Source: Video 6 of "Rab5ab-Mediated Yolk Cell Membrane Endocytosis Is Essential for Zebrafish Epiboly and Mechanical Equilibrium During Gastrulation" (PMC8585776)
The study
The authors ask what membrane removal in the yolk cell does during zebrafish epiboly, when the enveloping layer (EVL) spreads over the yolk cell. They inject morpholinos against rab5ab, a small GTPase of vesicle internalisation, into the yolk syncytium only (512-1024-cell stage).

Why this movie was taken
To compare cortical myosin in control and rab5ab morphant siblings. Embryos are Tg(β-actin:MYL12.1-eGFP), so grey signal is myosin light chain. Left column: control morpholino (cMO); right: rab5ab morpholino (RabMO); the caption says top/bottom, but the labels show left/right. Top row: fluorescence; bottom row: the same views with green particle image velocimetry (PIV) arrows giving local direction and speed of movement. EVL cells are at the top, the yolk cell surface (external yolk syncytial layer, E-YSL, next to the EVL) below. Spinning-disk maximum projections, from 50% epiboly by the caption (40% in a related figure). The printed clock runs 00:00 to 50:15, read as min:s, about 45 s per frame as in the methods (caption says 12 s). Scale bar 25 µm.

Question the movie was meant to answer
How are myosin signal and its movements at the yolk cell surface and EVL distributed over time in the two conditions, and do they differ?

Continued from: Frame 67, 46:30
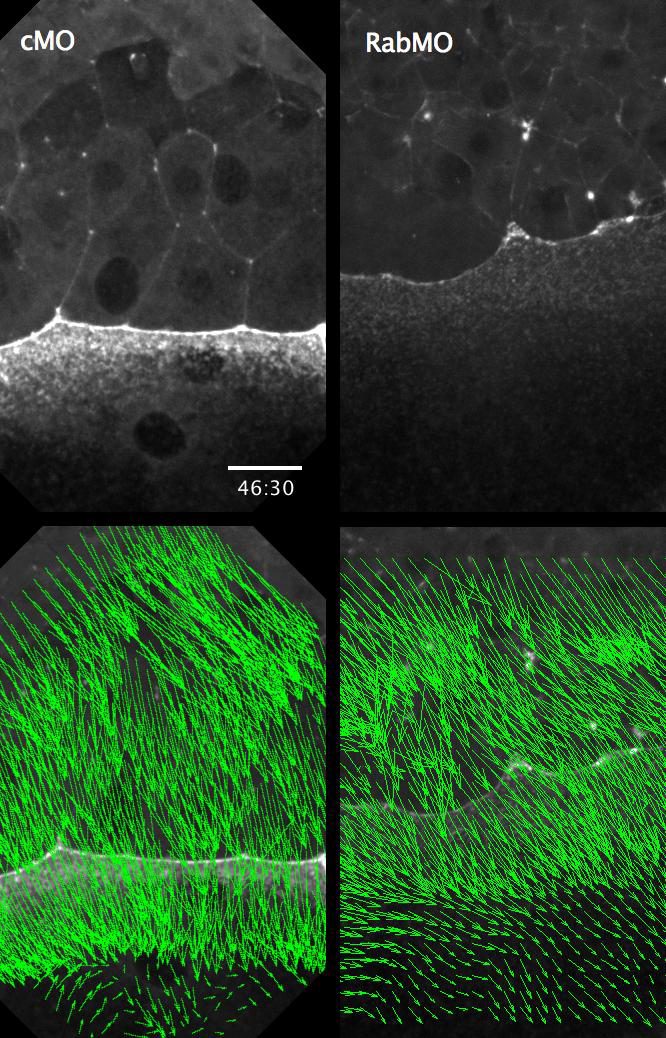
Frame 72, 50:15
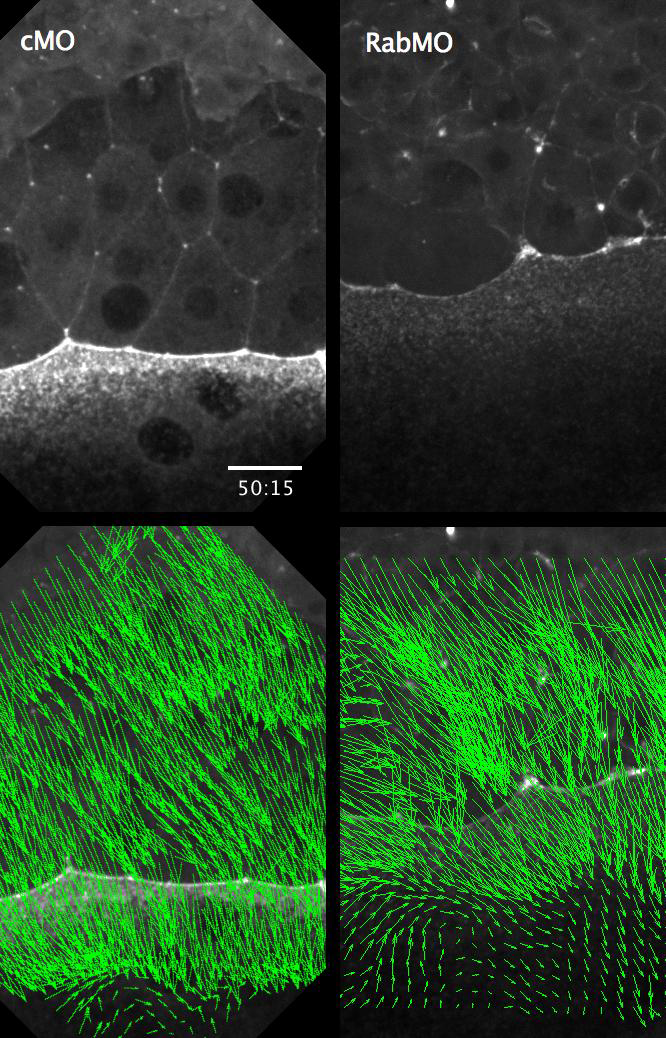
The control yolk cell ends the recording with its belt intact and its margin tightened. The margin gains 7-8 µm, about 1.9-2.1 µm per minute, and vertices one row behind nearly keep up, so the slight marginal lengthening does not clearly continue. The marginal edge followed since early on now spans about 41 µm and its myosin line stays bright. Movements beyond the belt stay small and mixed, again without slowing the advance. The myosin-poor patch within the belt moves about 11 µm vegetally, outpacing the margin, which favours a yolk nucleus over a gap carried in the cortex; the large patch moves only about 2 µm.

The morphant margin advances unevenly, 4-6 µm, still without a belt, and its large marginal cell still bulges about 14 µm toward the yolk. Its distal cortex loses its sideways stream by 48:45, and the EVL's sideways slide drops at the same time, so a shared sideways drift has probably paused. What remains of the distal movement is vegetalward on one flank and almost nothing on the other, where the animalward vectors are too small and brief to show a real inflow; no myosin concentrates there. Rounded myosin outlines appear in or beneath the EVL near the margin, perhaps deeper cells.

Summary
In epiboly the EVL spreads over the yolk cell, probably helped by actomyosin in the E-YSL ahead of it. The control yolk cell has a dense myosin belt against the EVL margin from 00:00 to 50:15. The margin advances by about 90 µm, at 1.6-1.7 µm per minute early and about 2 late. The belt keeps its place, but its cortex slows steadily away from the margin and moves animalward beyond about 25 µm, so the belt is compressed and remade rather than carried as a block. That inflow fades from about 0.5 µm per minute at 00:00 to nearly nothing by 46:30. From about 30:00 the margin also tightens: one marginal edge shortens from 47 to 41 µm by 50:15, flattens and gains myosin.

The rab5ab-depleted yolk cell builds no comparable belt, only a faint gradient that steepens slowly beside the margin. Its EVL still advances, unevenly, by roughly 50-60 µm, while sliding sideways. Cortex near it moves obliquely vegetalward and distant cortex sideways, with no sustained animalward flow. Its EVL carries heavy junctional myosin at first, reduced to scattered clusters by 50:15. One cell near the margin, probably a deep cell, divides at 12:00-15:00.

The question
The two embryos differ. In the control, myosin is concentrated in the E-YSL belt and weak at EVL junctions; vegetalward EVL meets animalward cortex (clearest at 00:00, also 20:15). In the morphant, yolk myosin is faint, EVL junctions are myosin-rich (00:00, 17:15), and opposing inflow is missing (17:15, 30:00, 42:00). Margin and cortex about 50 µm ahead close on each other at about 2 µm per minute throughout in the control, but at only 0.5-0.6 early and 1.1-1.3 late in the morphant.

The movie answers clearly for myosin distribution, since opposite changes in yolk and EVL cannot be a simple brightness difference. It answers fairly well for flow. Distant morphant cortex drifts about 20 µm sideways but only 4 µm vegetally in all, so shared drift explains some of the slide and little of the advance; moving nuclei distort some control vectors. With one embryo per condition, stage and region could matter, and membrane removal itself is not seen.

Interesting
1. Control advance does not slow as inflow fades. Single-frame lapses (16:30, 26:15-27:00, 31:30) are weak evidence, because the margin usually looks faster then, as a shift of the whole embryo would give. The gradual fading is firmer, but slow drift could also cause it, since closing speed stays constant, and the distant cortex leaves view. Belt tension or force from elsewhere may carry the margin. Test: laser cuts in the belt early and late, measuring recoil, with fixed landmarks.

2. The control margin shortens and straightens while cells one row behind keep nearly the same spacing, so contraction is focused at the EVL-yolk attachment. Straightening is known in normal epiboly (PMC13139408). A large morphant marginal cell still bulges about 14 µm at 50:15, although a small neighbour narrows from 14 to under 10 µm between 17:15 and 24:00. I am fairly sure of the control tightening; the comparison rests on few cells. Test: measure many margins at matched stages and cut along them.

3. Myosin accumulates at morphant EVL junctions although knockdown targets the yolk, then becomes sparser as the faint E-YSL gradient appears. This could be an epithelial response to altered pull and a delayed, incomplete yolk program. Some heavily labelled junctions drift out of view, and focus and tilt weaken the timing. Test: more stage-matched embryos, junction ablation, and rab5ab rescue in the yolk.

